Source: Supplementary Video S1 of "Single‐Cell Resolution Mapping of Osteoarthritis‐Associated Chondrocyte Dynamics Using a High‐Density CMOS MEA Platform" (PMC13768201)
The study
The authors culture primary human articular chondrocytes on poly-L-lysine-coated chips carrying dense electrode arrays, and test whether label-free electrical impedance can follow cell behaviour relevant to osteoarthritis.

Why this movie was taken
5% DMSO was used as a positive control for acute cellular stress. The movie is not a microscope image: it is a colour map of impedance in one active area of the chip (labelled Well6). Each small square is one electrode of a 32 × 32 array (8 µm electrodes, 15 µm pitch, about 480 × 480 µm in all). Colour gives impedance at a fixed frequency (1 kHz, 1 nA), from dark blue (0 MΩ) to dark red (1 MΩ); it is a composite signal that can depend on cell coverage, attachment, shape and viability. The printed titles run from "Before" to 04h 00min; scans are stated as every 15 min, but the file has only 16 frames, so some steps may be missing.

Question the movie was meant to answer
Does impedance across the array change during 5% DMSO treatment, and if so, when and where?

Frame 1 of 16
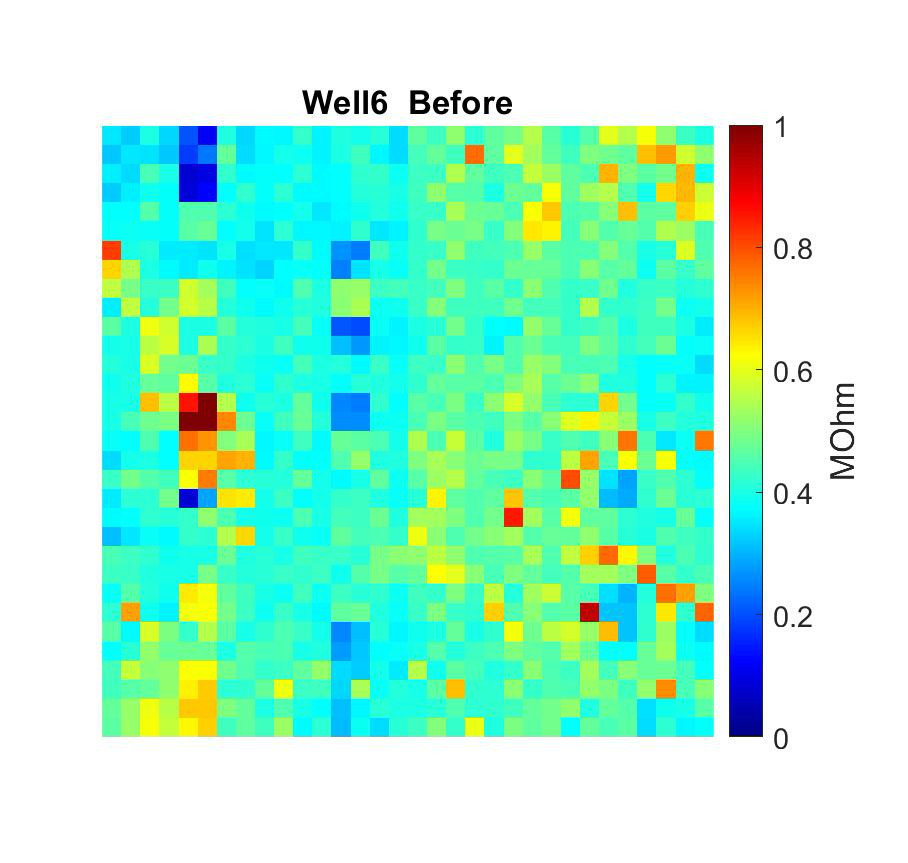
Primary human articular chondrocytes, the cells that maintain cartilage matrix, are sitting here on a poly-L-lysine surface, and the chip senses them through the current they obstruct. At 1 kHz an intact plasma membrane is largely insulating, so current from a covered electrode must squeeze through the thin cleft beneath the cell. Close adhesion and spreading therefore raise impedance, while rounding, detachment or a leaky membrane should lower it. With a 15 µm pitch, a spread chondrocyte could cover several electrodes. The experiment asks how this contact responds to 5% DMSO, which is strongly hyperosmotic at first and is known from other work to loosen membranes.

Before treatment the layer is uneven: most electrodes read about 0.35–0.5 MΩ, with scattered single electrodes and small groups at 0.6–0.8 MΩ and one compact cluster reaching the 1 MΩ limit. The high sites, including a broken oblique chain, are probably tightly attached or thicker cells, but the map cannot separate cells from bare electrodes without a cell-free reference. Two patterns look electrical rather than cellular: low readings in two-electrode-wide blocks aligned in the same columns, and a right half that steps up by about 0.07 MΩ along a straight line at the exact midline. Each electrode's own baseline, judged within its half, is therefore the fairest comparison.

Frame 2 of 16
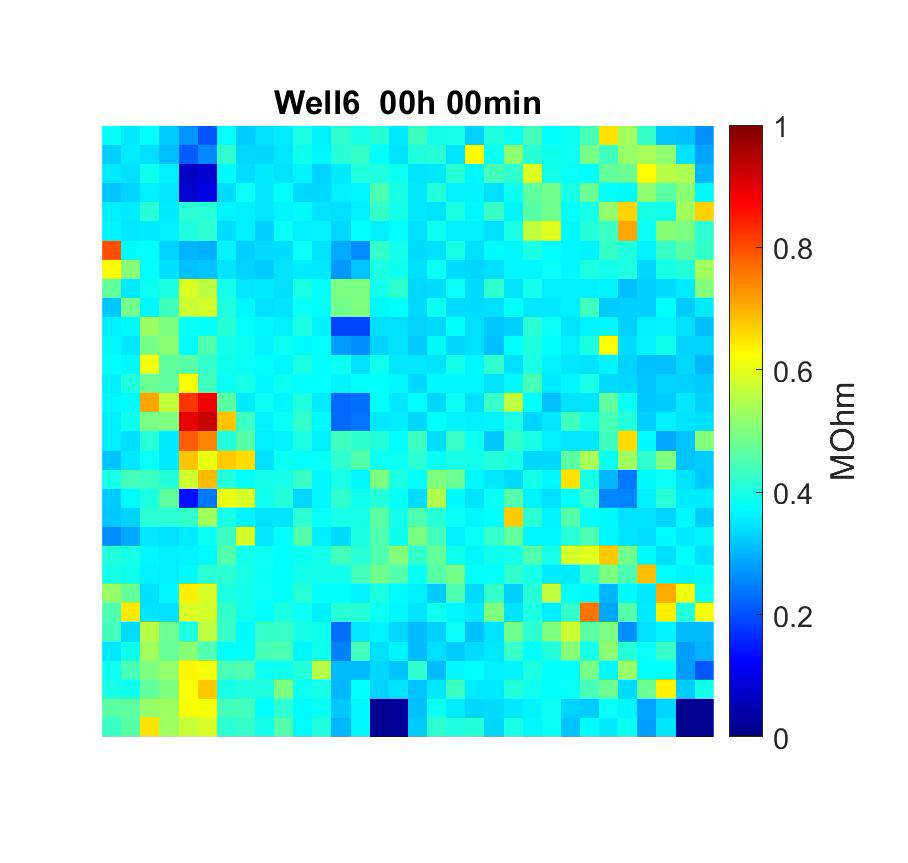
The chondrocytes nearest the upper-right corner have probably begun to lose their electrical seal by the first treatment scan, while most of the layer stays attached. There, readings fall by about 0.17 MΩ from "Before", twice the drop of the surrounding right half, and several edge sites reach 0.26–0.35 MΩ. The oblique chain dims but keeps its place, and the compact left cluster, previously at or near the display limit, still reads 0.8–0.9 MΩ, arguing against wholesale detachment.

The broader drop is less certain. The right half loses about 0.09 MΩ and the left only 0.03, with the change switching at the array's exact midline. Cells would not stop along such a line, so a readout shift between halves probably explains the excess. The rest could be osmotic shrinkage, as seen in fibroblasts in 10% DMSO (PMC3404987), a wider cleft, fluid exchange, temperature or drift; a leaky membrane is less likely, since those cells stayed nearly calcium- and dye-tight below 15% DMSO. DMSO usually lowers medium conductivity, which alone should raise impedance, and no vehicle control is shown. Two square blocks at the lower edge drop to nearly zero at the same position within each half, which points to readout failure rather than cell death.

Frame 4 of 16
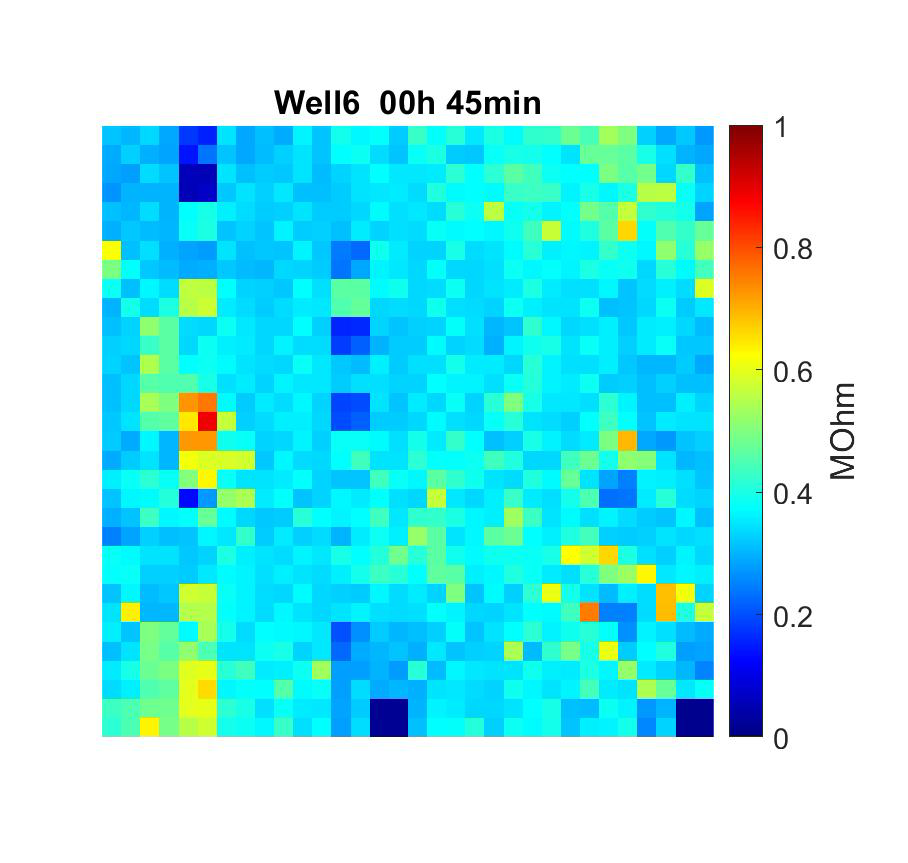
The chondrocytes at the upper-right corner keep letting go, and the unsealed area widens leftward by about one or two electrodes, 15–30 µm in 45 minutes. One edge site falls from 0.67 to 0.28 MΩ, and several electrodes in the corner now sit near 0.27–0.33 MΩ, probably close to bare. The compact left cluster also weakens, most of it from about 0.8–0.9 to 0.65–0.75 MΩ, while one electrode stays near 0.9. The left-edge site falls stepwise from 0.8 to 0.62 MΩ, and a few isolated high sites on the right are already near background by 30 minutes.

On the lower right, part of the oblique chain holds at 0.65–0.75 MΩ, with a neighbour rising slightly. Such site-to-site differences are hard to explain by uniform medium or temperature drift and suggest that some cells retract while others stay sealed. The general level slips only slightly, to about 0.33–0.39 MΩ. Most of that is a fall in the left half by 30 minutes while the right half stays flat, again switching at the midline, so a readout component remains likely. The left cluster shares the low blocks' two-electrode column, so its height may be partly electrode-derived.

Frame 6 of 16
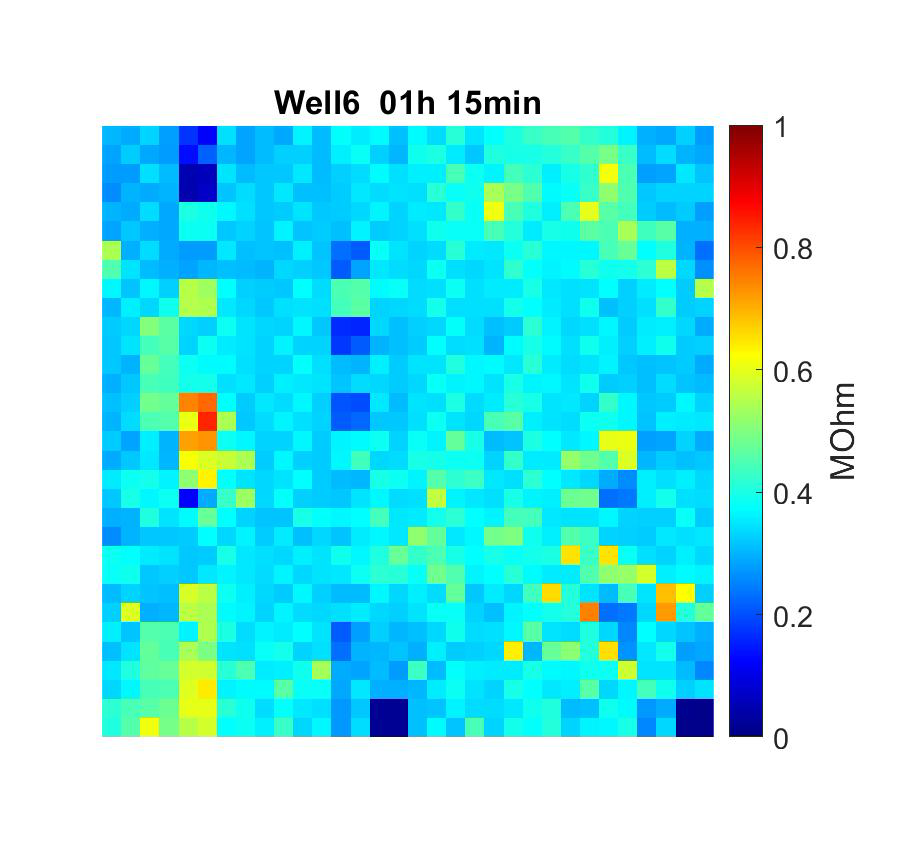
The chondrocyte contacts near the upper right now withdraw together to the left, while the rest of the layer barely changes. From 45 to 75 minutes the trailing side of this raised group recedes about two electrodes, 30 µm, leaving 0.27–0.33 MΩ behind it. Within it, one site falls from about 0.67 to 0.54 MΩ as electrodes to its left rise from about 0.5 to 0.6. Farther down on the right, a 0.7 MΩ site drops to about 0.6 as the electrode beside it, again to the left, climbs to match. The shared direction points to a sheet edge retracting or being pulled more than to independent rearrangement.

At roughly 50–60 µm/h the movement is several times faster than scratch closure by primary human osteoarthritic chondrocytes, about 14 µm/h (PMC4528856), so crawling is an unlikely explanation. It does not show whether the cells are alive or motile.

Elsewhere the typical level stays near 0.35 MΩ, the lower-right oblique chain keeps its place, and the brightest site in the left cluster slips only from about 0.9 to 0.85 MΩ. This plateau fits cells, medium or temperature settling after the initial disturbance, with contact lost mainly at the moving edge.

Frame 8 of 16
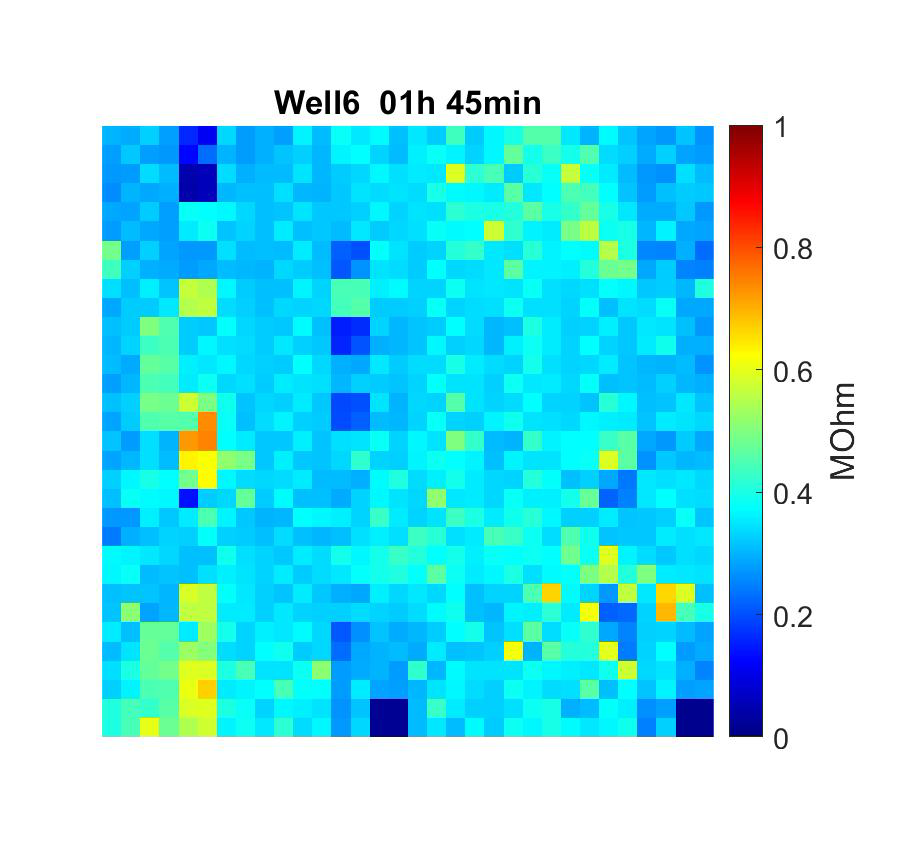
The upper-right chondrocyte band keeps retreating leftward while the typical level elsewhere holds near 0.34 MΩ. From 75 to 105 minutes its trailing side recedes another two or three electrodes, about 30–45 µm, and contacts nearest the right edge fade without replacement. New peaks appear ahead of it to the left, one reaching about 0.6 MΩ. Gain in front and loss behind, at roughly 60 µm/h, fits a sheet margin retracting with material gathered along it; loosened cells drifting together would look similar.

In the left cluster, the upper end loses its seal stepwise, from about 0.75 to 0.45–0.58 MΩ, and its peak falls from about 0.85 to 0.75. The adjoining electrodes below stay near 0.7–0.75 MΩ. This one-sided loss fits a cell margin retracting or lifting, and because electrodes in the same columns differ, it weakens an electrode-only explanation for the cluster.

The lower-right contacts do not join the leftward shift. Some drop from about 0.65–0.75 to 0.5–0.6 MΩ in place while the strongest hold near 0.65–0.7, so these cells probably remain anchored. The patchy weakening fits continuing stress, but does not show cell death.

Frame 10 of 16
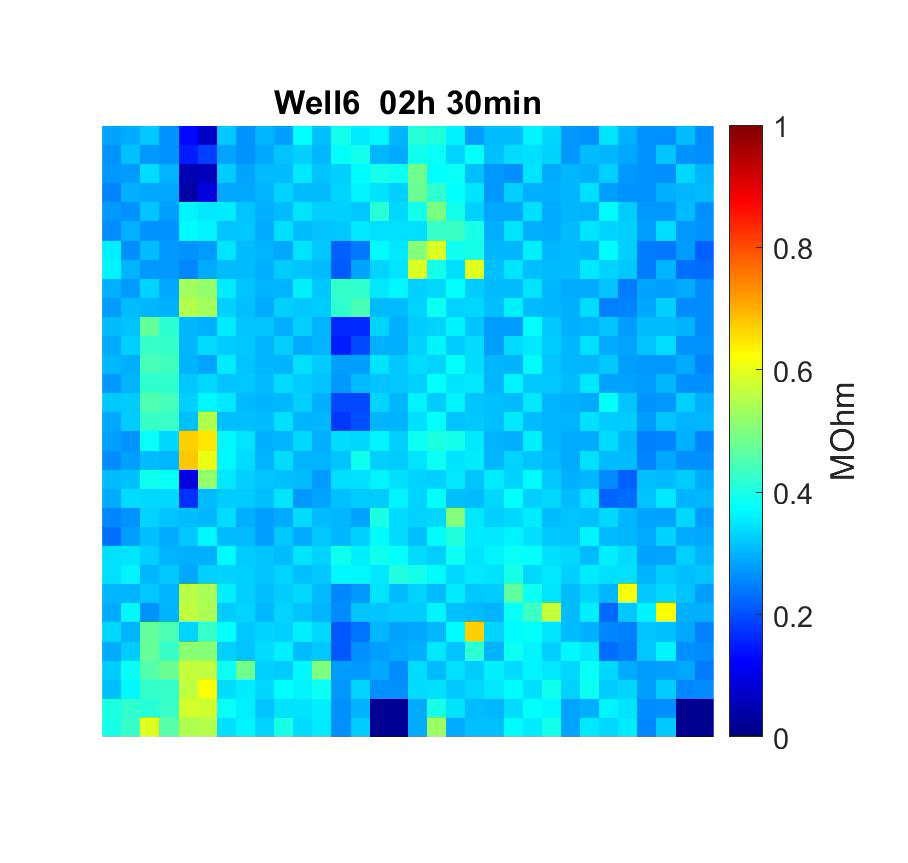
The chondrocytes' leftward withdrawal speeds up and spreads to most of the right half. The upper band moves about 30 µm by 2 h and another 60 µm by 02h 30min, close to 120 µm/h, roughly twice its earlier pace. Toward the upper centre, previously ordinary electrodes rise to 0.45–0.6 MΩ ahead of it, while the electrodes it left fall back. Such a fast, shared shift fits a layer retracting and bunching inward, or loosened cells carried together; crawling is unlikely.

The lower-right contacts, in place until 2 h, mostly let go within the next half hour, and a new 0.67 MΩ site appears to their left. Strong anchors there may have released, although the 30-minute gap prevents tracking individual contacts. The right-half background slips from about 0.31–0.38 to 0.28–0.33 MΩ, and a regular alternation between neighbouring electrodes now stands out, as expected if the electrodes' own pattern shows once cell-derived differences shrink.

The left cluster keeps weakening to about 0.67 MΩ, while an electrode at its lower end falls from about 0.5 to below 0.1, just above a site that was already low before treatment. Retraction may have uncovered another low-baseline electrode, though a readout fault is possible. No viability marker shows whether cells have died.

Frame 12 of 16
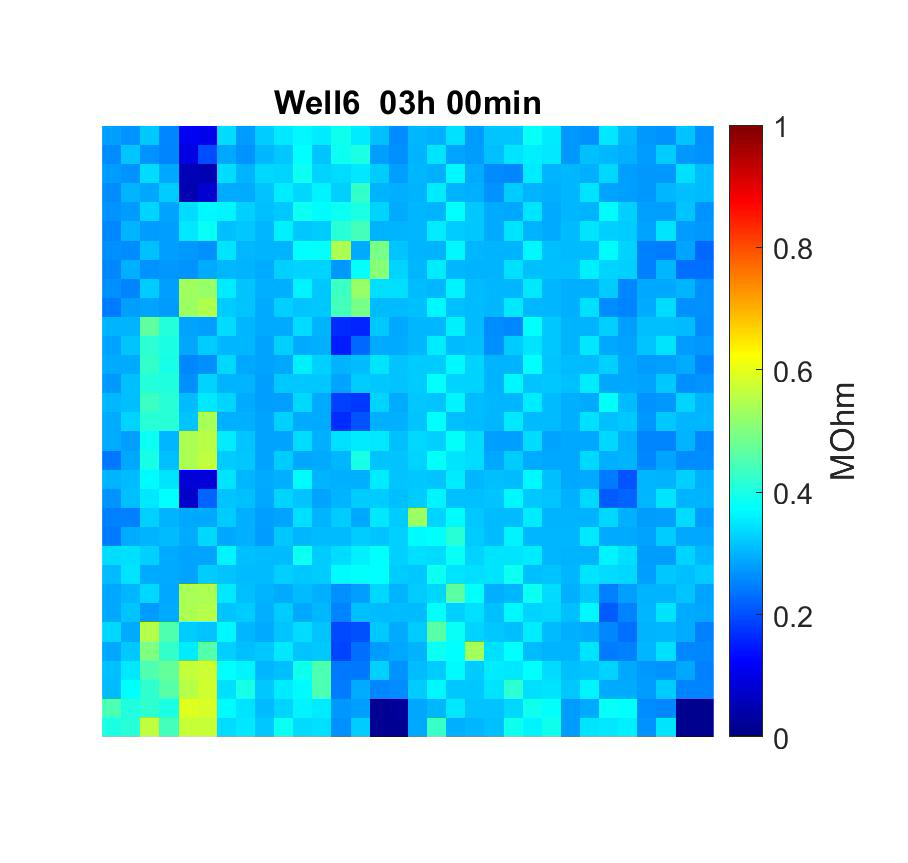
The chondrocytes probably withdraw from much of the right and central array as a retracting or peeling layer. At upper centre, the trailing side of the raised group recedes toward the left by about five electrodes, 75 µm in 30 minutes, leaving the regular alternating background near 0.3 MΩ. That is too fast for ordinary chondrocyte crawling. Raised sites farther down also reappear leftward, though weaker, while the two nearest the right edge fade by 02h 45min and are gone by 3 h. Ahead of the receding group, electrodes that had read about 0.2 MΩ rise as high as 0.55, so at least that low block was working and could sense arriving cell material.

The left cluster falls from 0.67 to about 0.55 MΩ, matching other blocks in its columns, which suggests its cell contribution is nearly gone. Its lower end is now a two-by-two low block, as expected if retraction has uncovered low-baseline electrodes, although a fault in that block cannot be ruled out. Detachment and contraction remain indistinguishable here, and neither proves death.

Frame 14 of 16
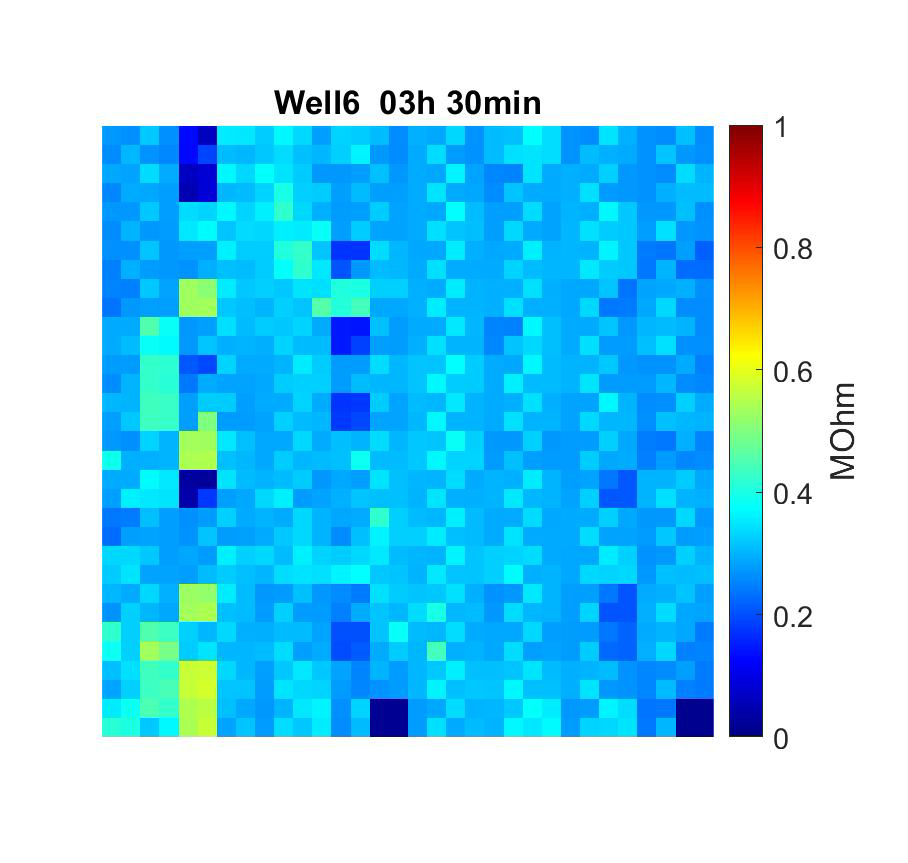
The remaining chondrocyte material keeps withdrawing leftward, losing contact as it goes. At upper centre, the raised band's trailing side recedes by up to four electrodes, about 60 µm in 30 minutes, and its peaks weaken from about 0.55 to 0.45 MΩ. Behind it, a two-by-two block falls back to about 0.2 MΩ. Having risen and then returned to its low baseline, this block strongly supports cells passing over working electrodes, rather than drift or readout failure.

Farther down, separate weak sites also reappear one or two electrodes to the left, and one near the lower centre disappears. The shared direction suggests a connected layer being pulled toward remaining attachments, or loosened cells carried by flow; independent crawling is less likely.

Most of the right half stays near 0.3 MΩ in its fixed alternating pattern, so few cells there probably remain sealed to the chip. Steady high blocks at lower left may be largely electrode baseline, although neighbouring sites still change, suggesting some remaining contact.

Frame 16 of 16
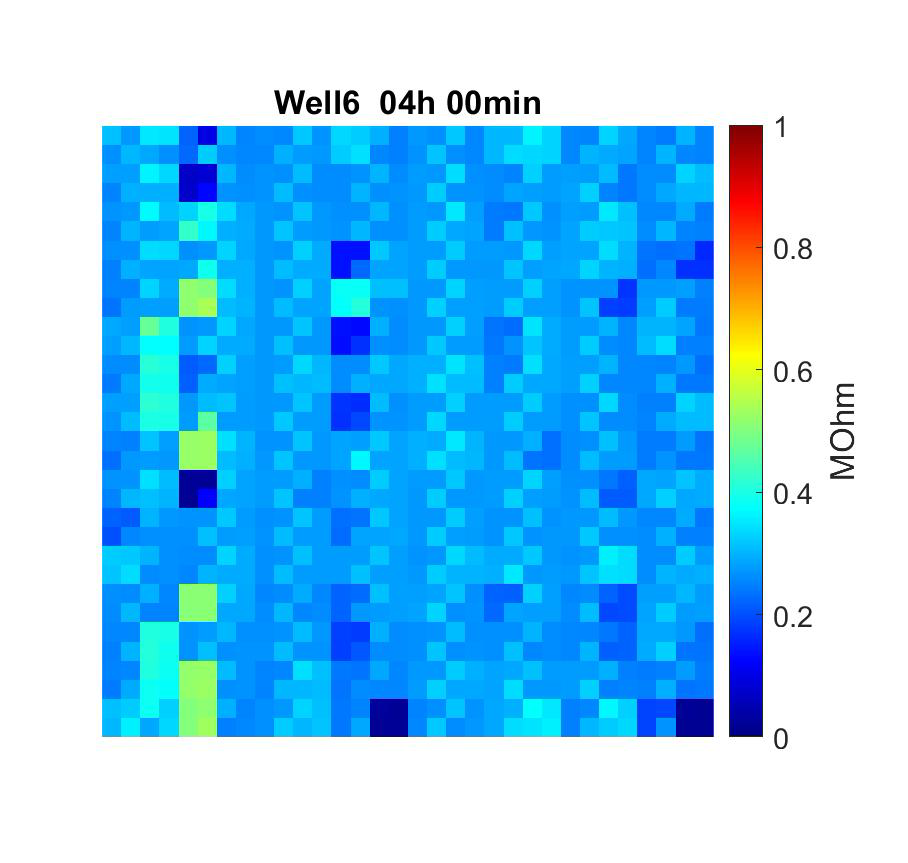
The last mobile chondrocyte material in the upper array withdraws to the left margin, probably leaving most electrodes without sealed cells. The raised band's trailing side recedes about four electrodes by 03h 45min, then one or two more by 4 h, roughly 75–90 µm in all. Only small sites near 0.4 MΩ remain. Ahead of it, electrodes at the upper left rise, one from below 0.2 to about 0.3 MΩ, as expected if cell material arrives there. Weak sites near the lower centre vanish by 03h 45min, and small peaks at the lower left also fade.

Elsewhere, background falls to about 0.25–0.3 MΩ and the fixed alternating pattern dominates; the surviving high blocks are probably mostly electrode baseline. Electrodes at the right edge, apparently bare for two hours, slip by about 0.01 MΩ too, so part of this last fall is probably drift, but the larger drop at the lower left suggests further lost contact there. This coordinated withdrawal fits sheet retraction or peeling better than independent crawling. Impedance clearly reports lost contact, but not death, and without a vehicle control DMSO's role stays unproven.

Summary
Chondrocytes raise impedance by spreading insulating membrane over electrodes and leaving only narrow clefts for current. Before treatment, most electrodes read about 0.35–0.5 MΩ, with isolated sites and a left cluster much higher. Typical readings then fell to about 0.35 MΩ by 45 minutes, but much of this early drop switched at the array's exact midline, so readout shifts probably contributed heavily. The more secure early event is lost contact at the upper-right corner, already visible at 00h 00min.

From about 45 minutes a raised band at the upper right moved left, at first near 50–60 µm/h and from about 1 h 45 min at roughly 100–130 µm/h. It crossed about 300 µm to the left margin, leaving a fixed electrode pattern near 0.25–0.3 MΩ. The lower-right contacts stayed in place until 2 h, then mostly let go. Low-baseline electrodes rose and fell as the band passed, strong evidence that cell material crossed working sensors. The chondrocytes therefore probably lost contact by collective retraction or peeling, at speeds well above scratch closure by human osteoarthritic chondrocytes, about 14 µm/h (PMC4528856). Neither outcome establishes death.

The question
Yes, impedance changes, mostly downward. Loss starts at the upper-right corner (frames 2–4) and travels left through the upper array (frames 4–9) while the typical level elsewhere is nearly flat. It spreads over most of the right half by 02h 30min (frame 10), then through the center toward the left by 4 h (frames 12–16), with late fading at the lower left. Local rises accompany the moving band. The authors' legend likewise describes a wave of decreasing impedance from top right toward bottom left and links it to cell movement in their images.

The movie answers when and where clearly, within gaps of up to 30 minutes, but explains why only partly. It has no vehicle control, cell-free reference, microscopy or viability marker, so DMSO's role and the cells' fate remain unproven. Persistent high and low blocks are probably mostly electrode baseline.

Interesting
First, contact is lost directionally and from one corner, although DMSO should reach the whole layer. A contractile sheet with a free edge there, or flow-driven peeling, could explain this. I am confident of the direction, but not the cause. Simultaneous phase imaging, a myosin inhibitor and reversed flow or chip orientation would help.

Second, lower-right contacts hold their positions until about 2 h, while the upper band has already moved some 90 µm. They may be stronger adhesions that pin the layer, and their release comes close to the band's speeding up; confidence is low to moderate. Vinculin and membrane-integrity imaging, registered to electrodes, could test this.

Third, the early broad decline may be mostly instrumental, with a smaller osmotic part. A leaky membrane is less likely at 5%, since fibroblasts stayed nearly calcium- and dye-tight below 15% DMSO (PMC3404987). Confidence is moderate that the midline step is not cellular and low for the remainder. Cell-free wells, multi-frequency impedance, an osmolarity-matched control and DMSO washout at 1 h could separate them.

